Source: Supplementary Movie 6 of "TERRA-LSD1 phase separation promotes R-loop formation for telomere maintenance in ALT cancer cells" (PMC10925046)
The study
The authors ask how the histone demethylase LSD1 and the telomeric RNA TERRA act at telomeres in human cancer cells that maintain telomeres without telomerase (the ALT pathway). They use a chemical dimerizer, TFH, designed to link eDHFR-tagged LSD1 to the Halo-tagged telomere protein TRF1.

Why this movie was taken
It tests a mutant, LSD1 ΔIDR,3KE, which lacks the disordered N-terminal region (residues 1-170) and has three lysines (K355, K357, K359) changed in the nucleic acid-binding surface. Live U2OS cells, spinning-disk confocal, 100x. Left: composite; middle: mCherry-eDHFR-LSD1 mutant (red, 561 nm); right: Halo-GFP-TRF1 (green), marking telomeres. TFH was added after the first time point. The printed clock runs from 0 to 192 min over 35 frames; the methods state 5 min intervals for up to 3 h, so exact spacing is unsure. Frames are probably projections of z stacks (0.5 µm steps, 8 µm total). Scale bar 5 µm.

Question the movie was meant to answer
How do the mutant LSD1 and TRF1 signals behave over time once the dimerizer is added?

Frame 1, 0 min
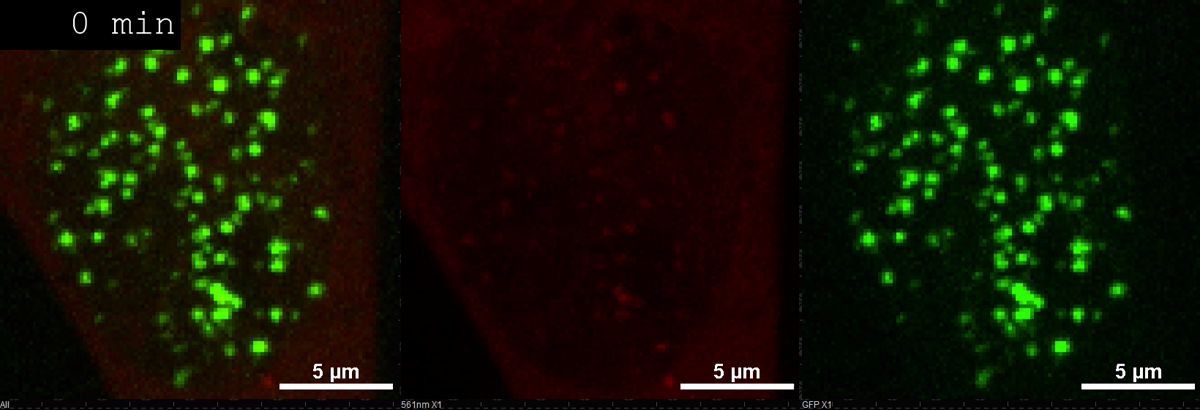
This nucleus belongs to a U2OS cell, which maintains its telomeres by ALT, a recombination-based pathway that copies telomeric DNA from other telomeric templates instead of using telomerase. Halo-GFP-TRF1 binds the duplex telomeric repeats, so each focus is one telomere or a few close together. In ALT cells generally, telomeres vary widely in length and some gather in PML-containing bodies, where repair factors concentrate and TERRA is often found. LSD1 is best known for demethylating histone H3, but its disordered N-terminus and nucleic acid-binding surface could also support multivalent contacts with RNA or proteins. The mutant lacks both features; once TFH links eDHFR to Halo, the experiment can ask whether it is recruited, and whether recruitment alone changes telomere organization.

Before dimerizer, the telomeres are mostly separate, with dozens of TRF1 foci of unequal brightness and one irregular group already present, though overlap in a projection could contribute. The mutant LSD1 is mostly diffuse and about one and a half times stronger in the cytoplasm than in the nucleus, possibly because the deletion removes the nuclear localization signal mapped to residues 112–117 [PMC11388019]; the movie does not test this. A few faint mCherry spots coincide with bright TRF1 foci; bleed-through or weak prior association could explain them, so they set the baseline for judging recruitment.

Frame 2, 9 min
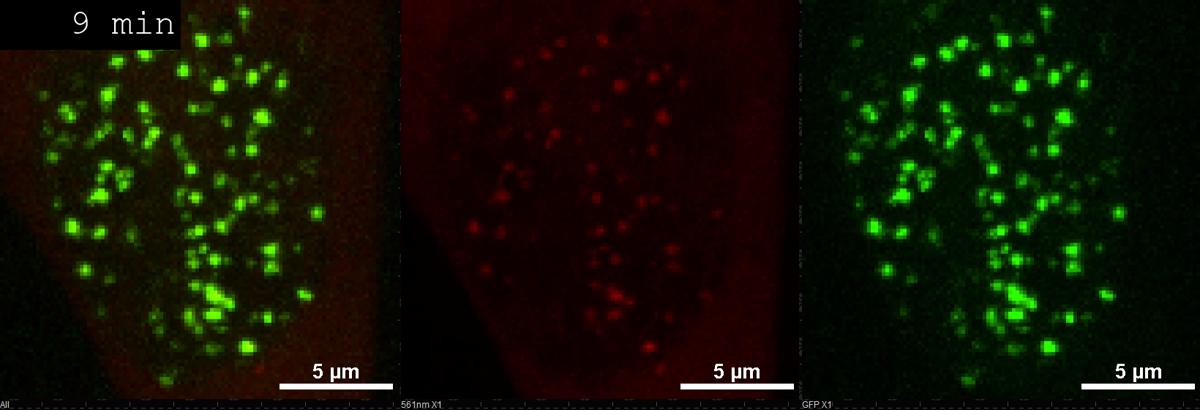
TFH is now tethering the LSD1 mutant to telomeres: within the first 9 minutes, distinct mCherry foci have appeared across the nucleus at the positions of TRF1 foci. TRF1 has not brightened in parallel, so bleed-through cannot easily account for the gain. The link runs from eDHFR through TFH to Halo, so it needs neither the disordered N-terminus nor the three lysines. Brighter TRF1 foci tend to carry more mutant, as expected if the number of Halo sites sets how much can dock.

Much of the mutant still lies in the cytoplasm. The foci probably draw first on the nuclear pool, with further loading perhaps limited by how fast the large fusion protein enters the nucleus.

The telomeres themselves keep nearly the same arrangement. Neighbours shift slightly, as expected from constrained chromatin motion, and the pre-existing group persists without clearly gaining members. So recruitment has begun without visible clustering, though 9 minutes is too early to rule out a slower response.

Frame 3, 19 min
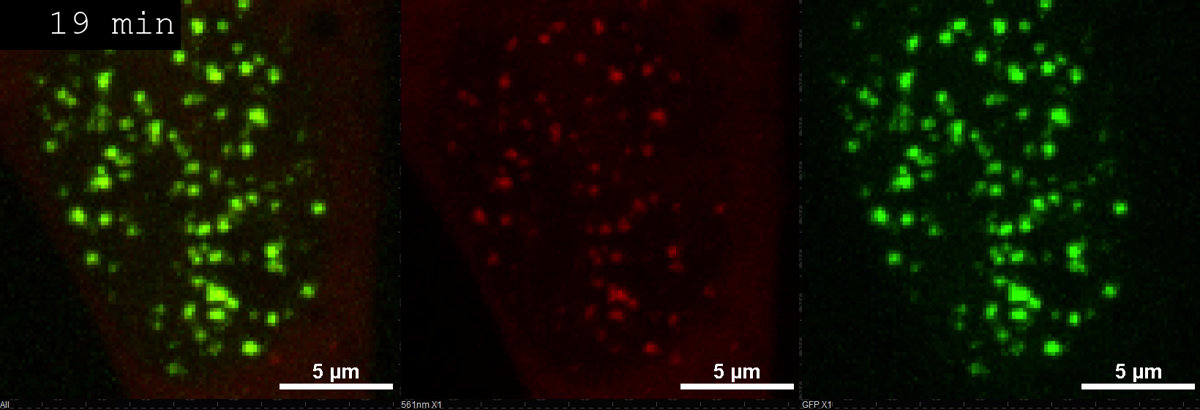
The telomeres are still loading the LSD1 mutant: its signal at TRF1 foci rises by about 40% between 9 and 19 minutes while TRF1 stays level, and weaker mCherry foci become easier to see. Much of the mutant remains in the cytoplasm. Loading is therefore continuing well beyond the first docking, so Halo sites are not yet limiting; the pace may be set by supply of mutant to the nucleus.

The nucleus is also turning or deforming. Telomeres nearest the cell's free edge slide about 0.5 µm along the nucleus while those on the far side move only about 0.1 µm, as that cell edge retracts.

Within this motion, close neighbours rearrange without net gathering. One pair of TRF1 foci draws into an elongated spot, while a nearby compact group loosens into separate, dimmer foci. Movement in both directions over less than a micrometre suggests constrained chromatin motion, with some contacts possibly only overlaps in projection. Each TFH molecule joins one eDHFR to one Halo, so it should decorate telomeres rather than bridge them; pulling telomeres together would probably need LSD1 to make further contacts, which this mutant may lack.

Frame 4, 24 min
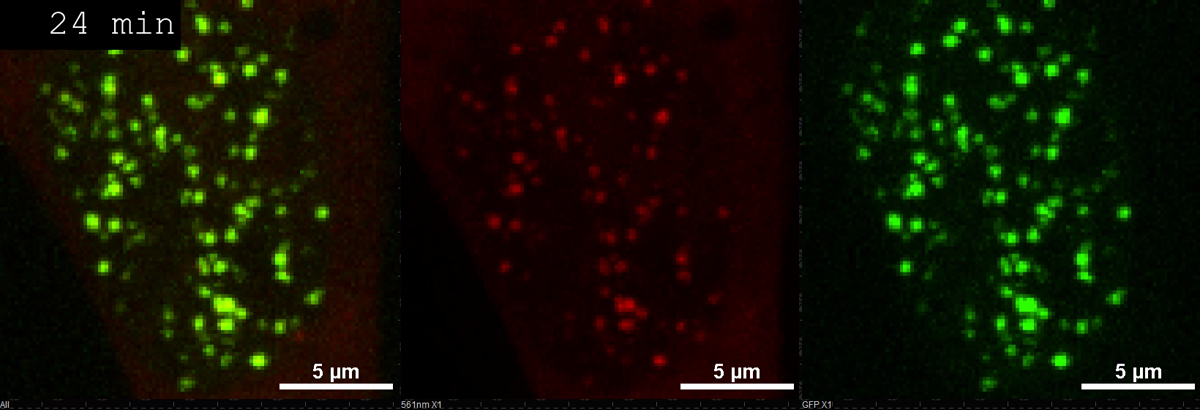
The nucleus is shifting and deforming as the cell edge retracts, while its telomeres keep accumulating mutant LSD1 without gathering. TRF1 foci nearest the cell's free edge move about 0.5 µm inward and those on the far side about half as far, so the field narrows a little. The cell edge retracts in the same direction, and the mCherry foci travel with their TRF1 partners. This probably reflects cell-shape change or a slight roll of the nucleus, so the closer spacing should not be read as telomere attraction.

Within that shared motion, neighbourhoods persist. The large pre-existing group keeps the same recognisable members and gains none; one nearby pair moves closer while another adjacent pair separates more clearly. Mutant LSD1 at the foci rises by a further 15–20% in five minutes with TRF1 nearly level, so docking has not reached a plateau. So far, tethering of this mutant has not been sufficient to cluster telomeres.

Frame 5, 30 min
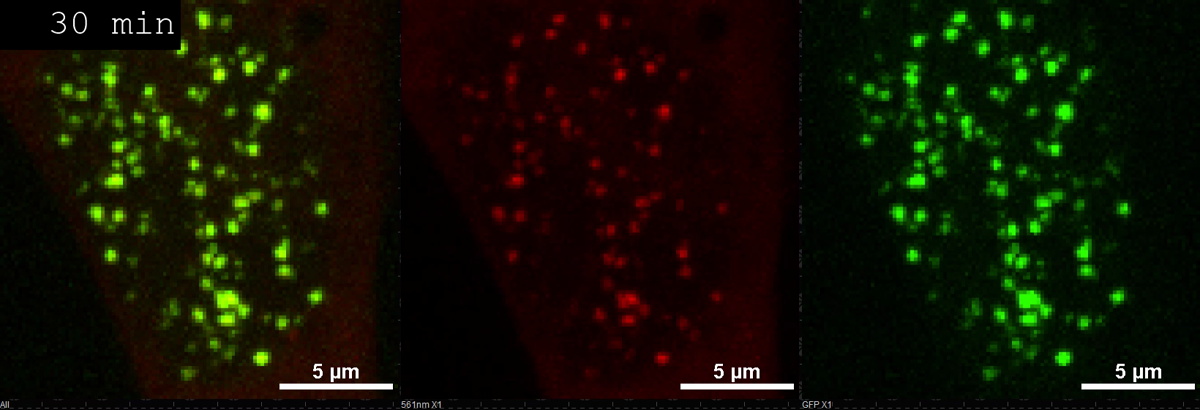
The telomeres are still jostling within their neighbourhoods rather than coming together, about half an hour into tethering. One compact TRF1 group loosens as a dimmer focus separates from its bright partner, and a stacked pair near the opposite side of the nucleus opens a clearer gap. Elsewhere a faint focus shifts between two brighter ones without fusing to either, and the large pre-existing group keeps its place and approximate size. Contacts that part this readily are probably chance proximity or overlap in projection, not adhesion between telomeres.

The nucleus also continues its slight shift: foci on the free-edge side move together by roughly 0.4–0.5 µm, while those opposite move about 0.2 µm the same way, so a drift with a small rotation or deformation is likely.

Mutant LSD1 stays on the TRF1 foci as they move, showing that the tether holds. Its focal signal rises by roughly another 15% over TRF1 foci of constant brightness, so loading continues steadily, and the cytoplasmic pool remains substantial.

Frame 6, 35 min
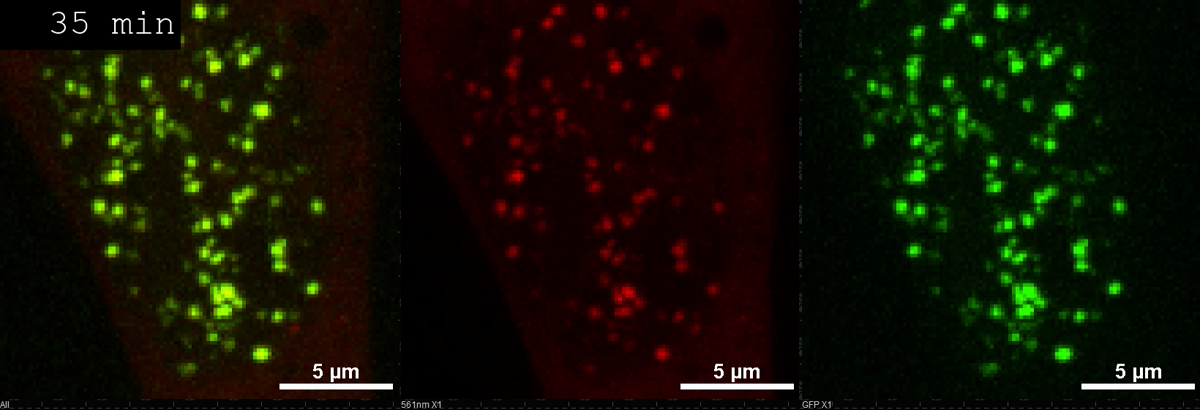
The telomeres are still making and losing close contacts without building larger clusters. The stacked TRF1 pair that parted by 30 min is closing up again, and another close pair has merged into one elongated spot. Nearby, a compact set of dimmer foci splits into two, and an elongated focus stretches into two weaker lobes. Short-range moves in both directions fit constrained chromatin motion, and the reversal argues against either stable adhesion or steady dispersal.

The large pre-existing group packs somewhat tighter, with foci that sat at its margin now against the rest, but no distant telomere joins it. This could be local contact or a change of viewing angle, since most foci shift the same way by about 0.3 µm and the far side moves slightly inward, as in a small roll of the nucleus.

Mutant LSD1 follows this regrouping focus by focus, and its focal signal gains about another tenth relative to TRF1. Occupancy is rising without evident bridging.

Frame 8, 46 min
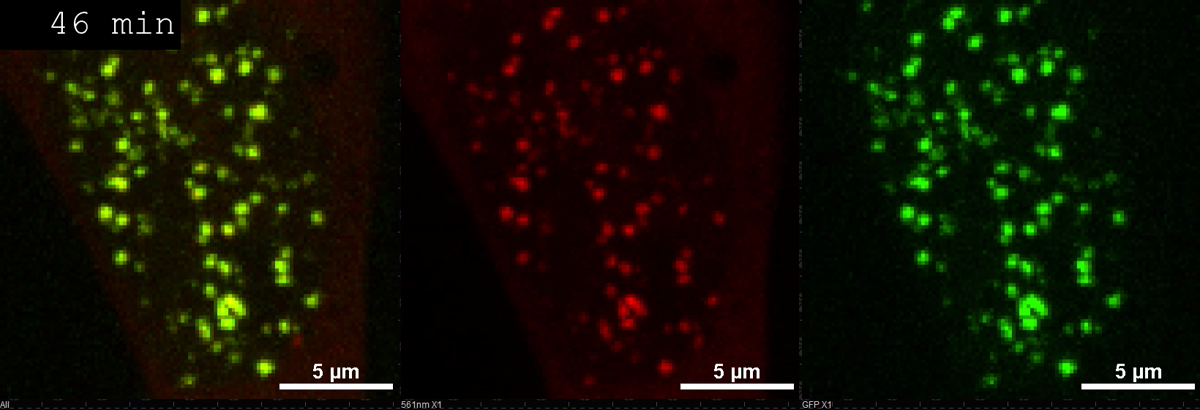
The telomeres in the large pre-existing group are rearranging among themselves rather than recruiting others. Its foci draw into a tight arch around a small dark gap, with one bright focus still below, and no neighbour joins. Because mutant LSD1 follows the same arch, the tether remains intact. Some distances within the group shorten, so local compaction is possible, but a turn relative to the viewing axis could produce the same change.

Elsewhere contacts loosen: a merged pair beyond the group parts into a bright and a dimmer focus by 40 min and stays apart, while a round focus beside the group stretches into an elongated one. Most telomeres also share a drift of about 0.3–0.4 µm, again mostly nuclear movement. A cytoplasmic body that excludes the mutant, probably a vacuole, travels about 1.7 µm, underlining how restrained the telomeres are.

Mutant LSD1 at the foci climbs by nearly a fifth over 35–46 min while TRF1 holds level. Loading is thus still under way, and the greater occupancy still produces no net clustering.

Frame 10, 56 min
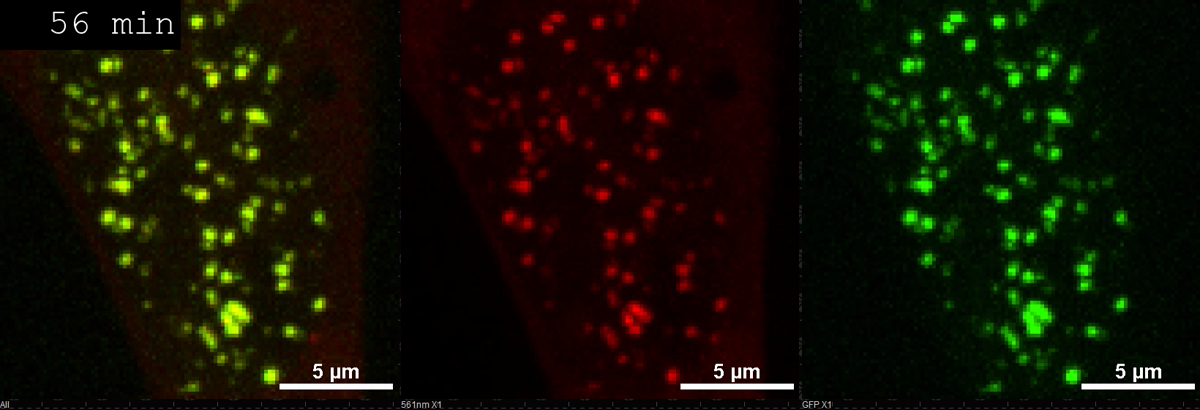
The large telomere group is closing up on itself while recruiting no neighbours. The gap under its arch narrows to a slit by 51 min and is nearly filled by 56 min, as the focus below comes against the rest. Mutant LSD1 still resolves into separate spots within the group, so its members are packed or overlapping more than fused. The group predates TFH and has changed shape repeatedly, so this is probably local chromatin movement or a turned view, although weak cohesion among its members cannot be excluded.

Outside it, contacts still go both ways. An elongated focus beside the group rounds up by 51 min and stretches again by 56 min, while a tight stack on the far side opens as its end focus separates. Many telomeres also share a shift of about 0.2–0.3 µm, consistent with continued nuclear movement. Nearly an hour in, mutant LSD1 at the foci has gained roughly another tenth since 46 min with TRF1 unchanged, and this steady loading brings no wider clustering.

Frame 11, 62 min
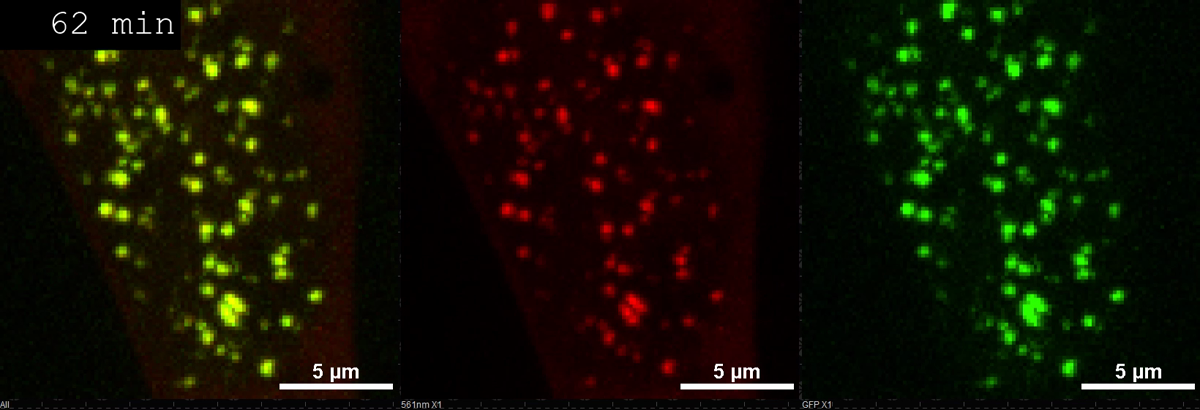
The telomeres mostly move as a set in this interval, carried by the nucleus, with little local regrouping. TRF1 foci all shift the same way by about 0.4 µm, mainly toward one end of the nucleus; the cytoplasmic vacuole does not follow them along that axis, though it moves sideways with the retracting cell edge beside it. The nucleus is therefore probably sliding or turning slightly within the cell, rather than the whole field simply drifting.

Beneath that movement, neighbourhoods are conserved. Two elongated foci become more compact, while a three-part stack keeps its bright centre as one end fades. Such changes, smaller than a micrometre, could be chromatin jostling or movement in depth. The large group remains closed up with no recruits, and its mutant LSD1 still resolves into adjoining spots, again suggesting packing over fusion.

Mutant LSD1 travels with its telomeres and gains a further 7–8% in focal signal over level TRF1. An hour into tethering, rising occupancy by this mutant still produces no wider clustering, consistent with the missing regions being needed for bridging, though this movie alone cannot show that.

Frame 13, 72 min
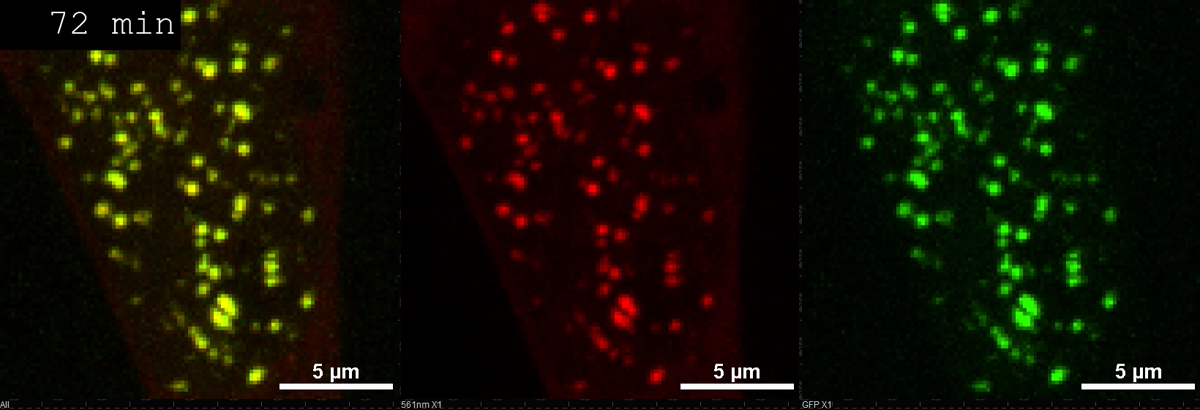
The large telomere group is loosening within itself, so its tight packing at 56–62 min did not lead to fusion. By 67 min a narrow slit divides it into two lobes, seen with both TRF1 and mutant LSD1, and the split persists at 72 min. The lobes remain side by side, so weak cohesion within this pre-existing group is still possible, but it gains no obvious recruit.

Nearby contacts also open. One focus elongates by 67 min and resolves into a brighter and a dimmer spot by 72 min, the three-part stack straightens with clearer gaps, and a focus beyond the group is drawn out into a short row. This is probably chromatin moving over fractions of a micrometre, or partners turning out of overlap in the projection.

The cell edge on the vacuole side retracts about 0.6 µm, and most telomeres shift the same way by roughly 0.2–0.3 µm, so the nucleus is probably carried by cell-shape change. Mutant LSD1 stays tethered throughout and continues to accumulate, gaining about a tenth relative to TRF1 across the ten minutes.

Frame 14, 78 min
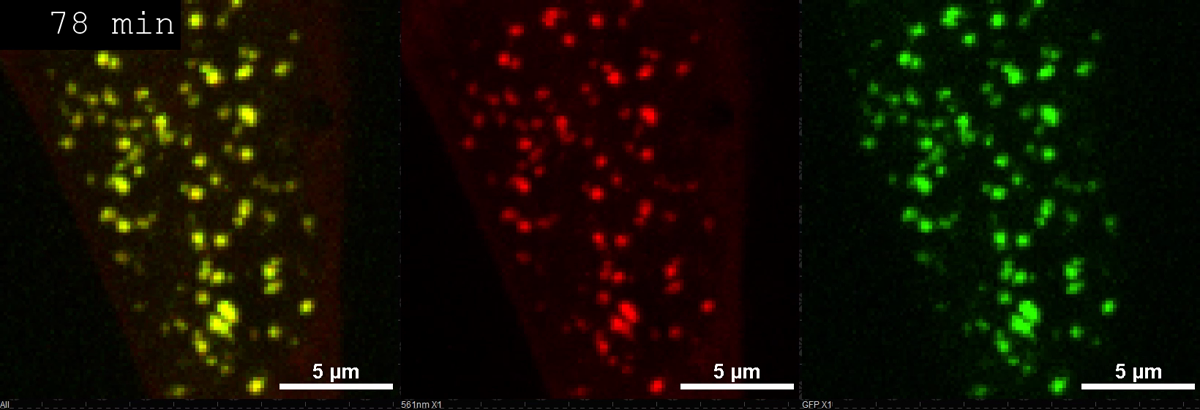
The large telomere group keeps its two-lobed form as its outline changes. TRF1 now bridges part of the slit, but mutant LSD1 still shows two bright lobes about 0.75 µm apart with a clear dip between them, as at 72 min. The lobes are therefore still neighbours in contact and not a fused mass, whether held by weak cohesion or by a shared chromatin neighbourhood. No distant telomere joins the group.

Outside it, contacts change in both directions. The three-part stack shortens into two close foci, and a bright focus absorbs or overlaps the dimmer one beside it, while a small lobe draws away from another bright focus and a dim, blurred focus stretches into two parts. Most telomeres also share a shift of roughly 0.3 µm, whereas the cytoplasmic vacuole moves about 0.8 µm, so nuclear movement continues.

Mutant LSD1 at the TRF1 foci rises by about another 7%, bringing its ratio to TRF1 to more than three times that at 9 min. Higher occupancy still brings no net clustering.

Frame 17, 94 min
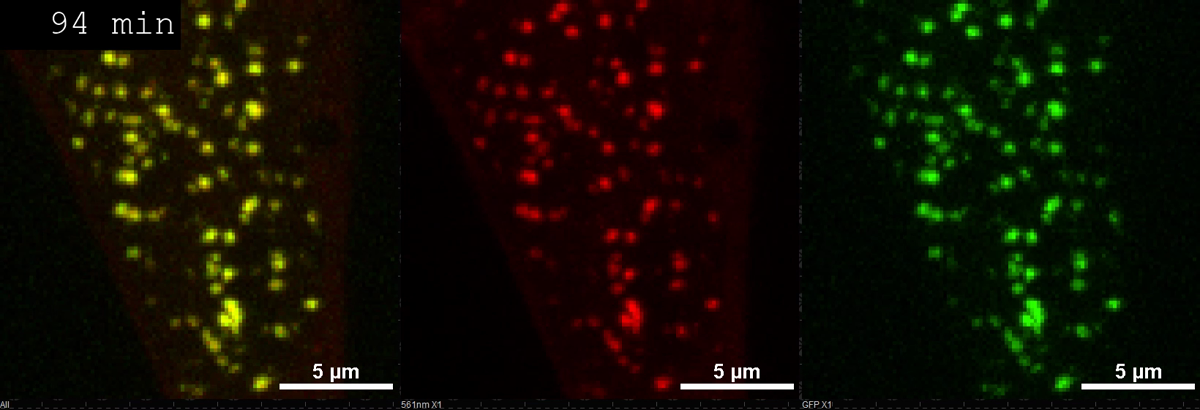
The telomeres are still exchanging neighbours while the LSD1 mutant stays tethered, with no move toward wider clustering at about an hour and a half. In the large pre-existing group, the two lobes draw closer, from about 0.75 to 0.6 µm, and the cleft between them becomes shallow by 94 min, leaving a more compact, elongated mass. Mutant LSD1 follows that shape and no outside focus joins, so weak cohesion, chromatin confinement or a turned view all remain possible.

Contacts outside it go both ways. A touching pair on the far side separates progressively, its centres moving from about 0.7 to 0.9–1.0 µm apart, and an elongated focus parts into two by 89 min. Meanwhile two foci nearer the free edge draw together from about 0.85 to 0.6 µm.

Most telomeres shift sideways by 0.2–0.5 µm, largely after 89 min. The vacuole shares this, so it is probably whole-cell or stage drift. Along the nucleus's long axis, however, it moves opposite to the telomeres, so some independent nuclear movement probably continues.

Mutant LSD1 relative to TRF1 now holds level from 78 to 94 min, so its rise has paused. Both proteins dim together at 89 min and partly recover, as expected from focus or illumination and not from loss of the tether. The cytoplasmic pool is now little stronger than the nuclear one.

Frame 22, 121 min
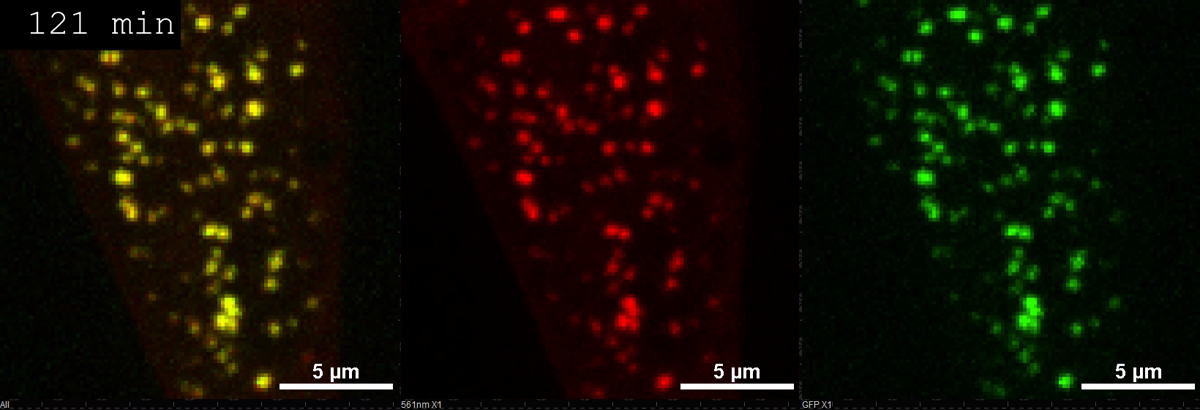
The telomeres are still regrouping locally rather than clustering, two hours into tethering of the LSD1 mutant. One bright elongated TRF1 focus comes apart stepwise, showing a trailing lobe by 110 min and an arc of dimmer foci by 121 min. A second elongated focus nearby spreads into a short, dim row. Conversely, a two-part focus on the free-edge side rounds up by about 110 min, while the adjacent pair stays in contact, its centres wavering around 0.6 µm and then closing to about 0.5 µm. Another pair above the large group draws in from about 0.8 to 0.6 µm. The splitting foci were therefore probably several telomeres in close contact or overlapping in depth.

The large group remains compact and changes outline, but takes in no clear neighbour.

Some peripheral foci fade, including one near the vacuole-side margin, where mutant LSD1 and TRF1 dim together while bright foci elsewhere persist. Loss of the tether would dim LSD1 alone, so movement in depth or a tilting nucleus is more likely. Elsewhere the mutant remains on TRF1 foci; its ratio to TRF1 edges up, but mainly because TRF1 dims, probably by bleaching. Its occupancy still yields no net clustering.

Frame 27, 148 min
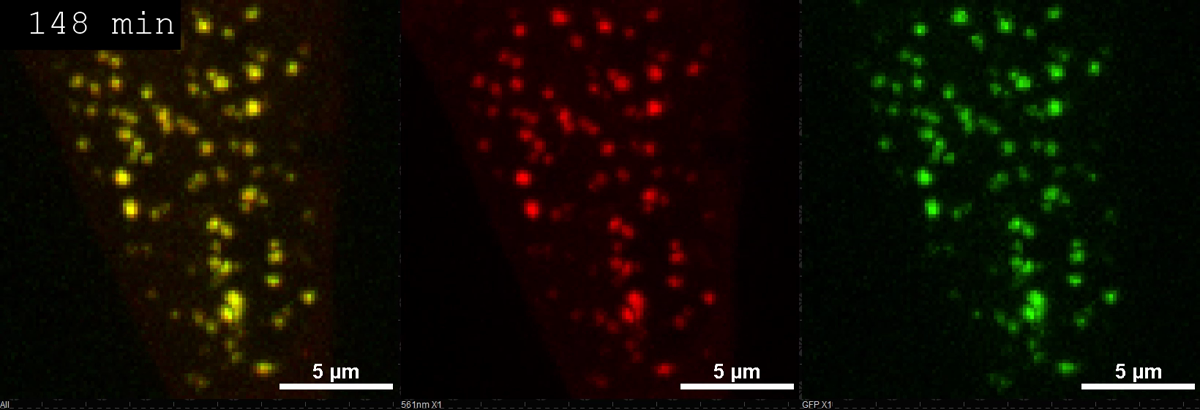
Two neighbouring telomere foci near the free edge now come together and stay together, while most others only trade contacts, nearly two and a half hours into tethering of the LSD1 mutant. The pair, touching at 121 min, becomes a single round focus by 132–137 min in both TRF1 and mutant LSD1, and remains one at 148 min with roughly the pair's combined signal. This could be real coalescence of two neighbours or close stacking in depth, which the projection cannot separate. It is a local event, and no other foci are drawn in.

The arc of dim foci left when a bright focus came apart by 121 min draws back around a brighter centre by about 132 min, then dims and loosens slightly by 148 min. That split was therefore partly reversible, as expected for neighbours confined in the same chromatin region. A stretched focus on the vacuole side resolves into two touching spots by 143 min.

A marginal focus that had nearly vanished at 121 min returns in both TRF1 and mutant LSD1 by 126 min and persists, supporting movement in depth over loss of the tether.

The large group shifts its outline but gains no clear recruit. After 132 min TRF1 and mutant LSD1 dim together by about 10–15%, and their ratio stays level, so bleaching or focus is likelier than unloading, and loading has nearly stopped.

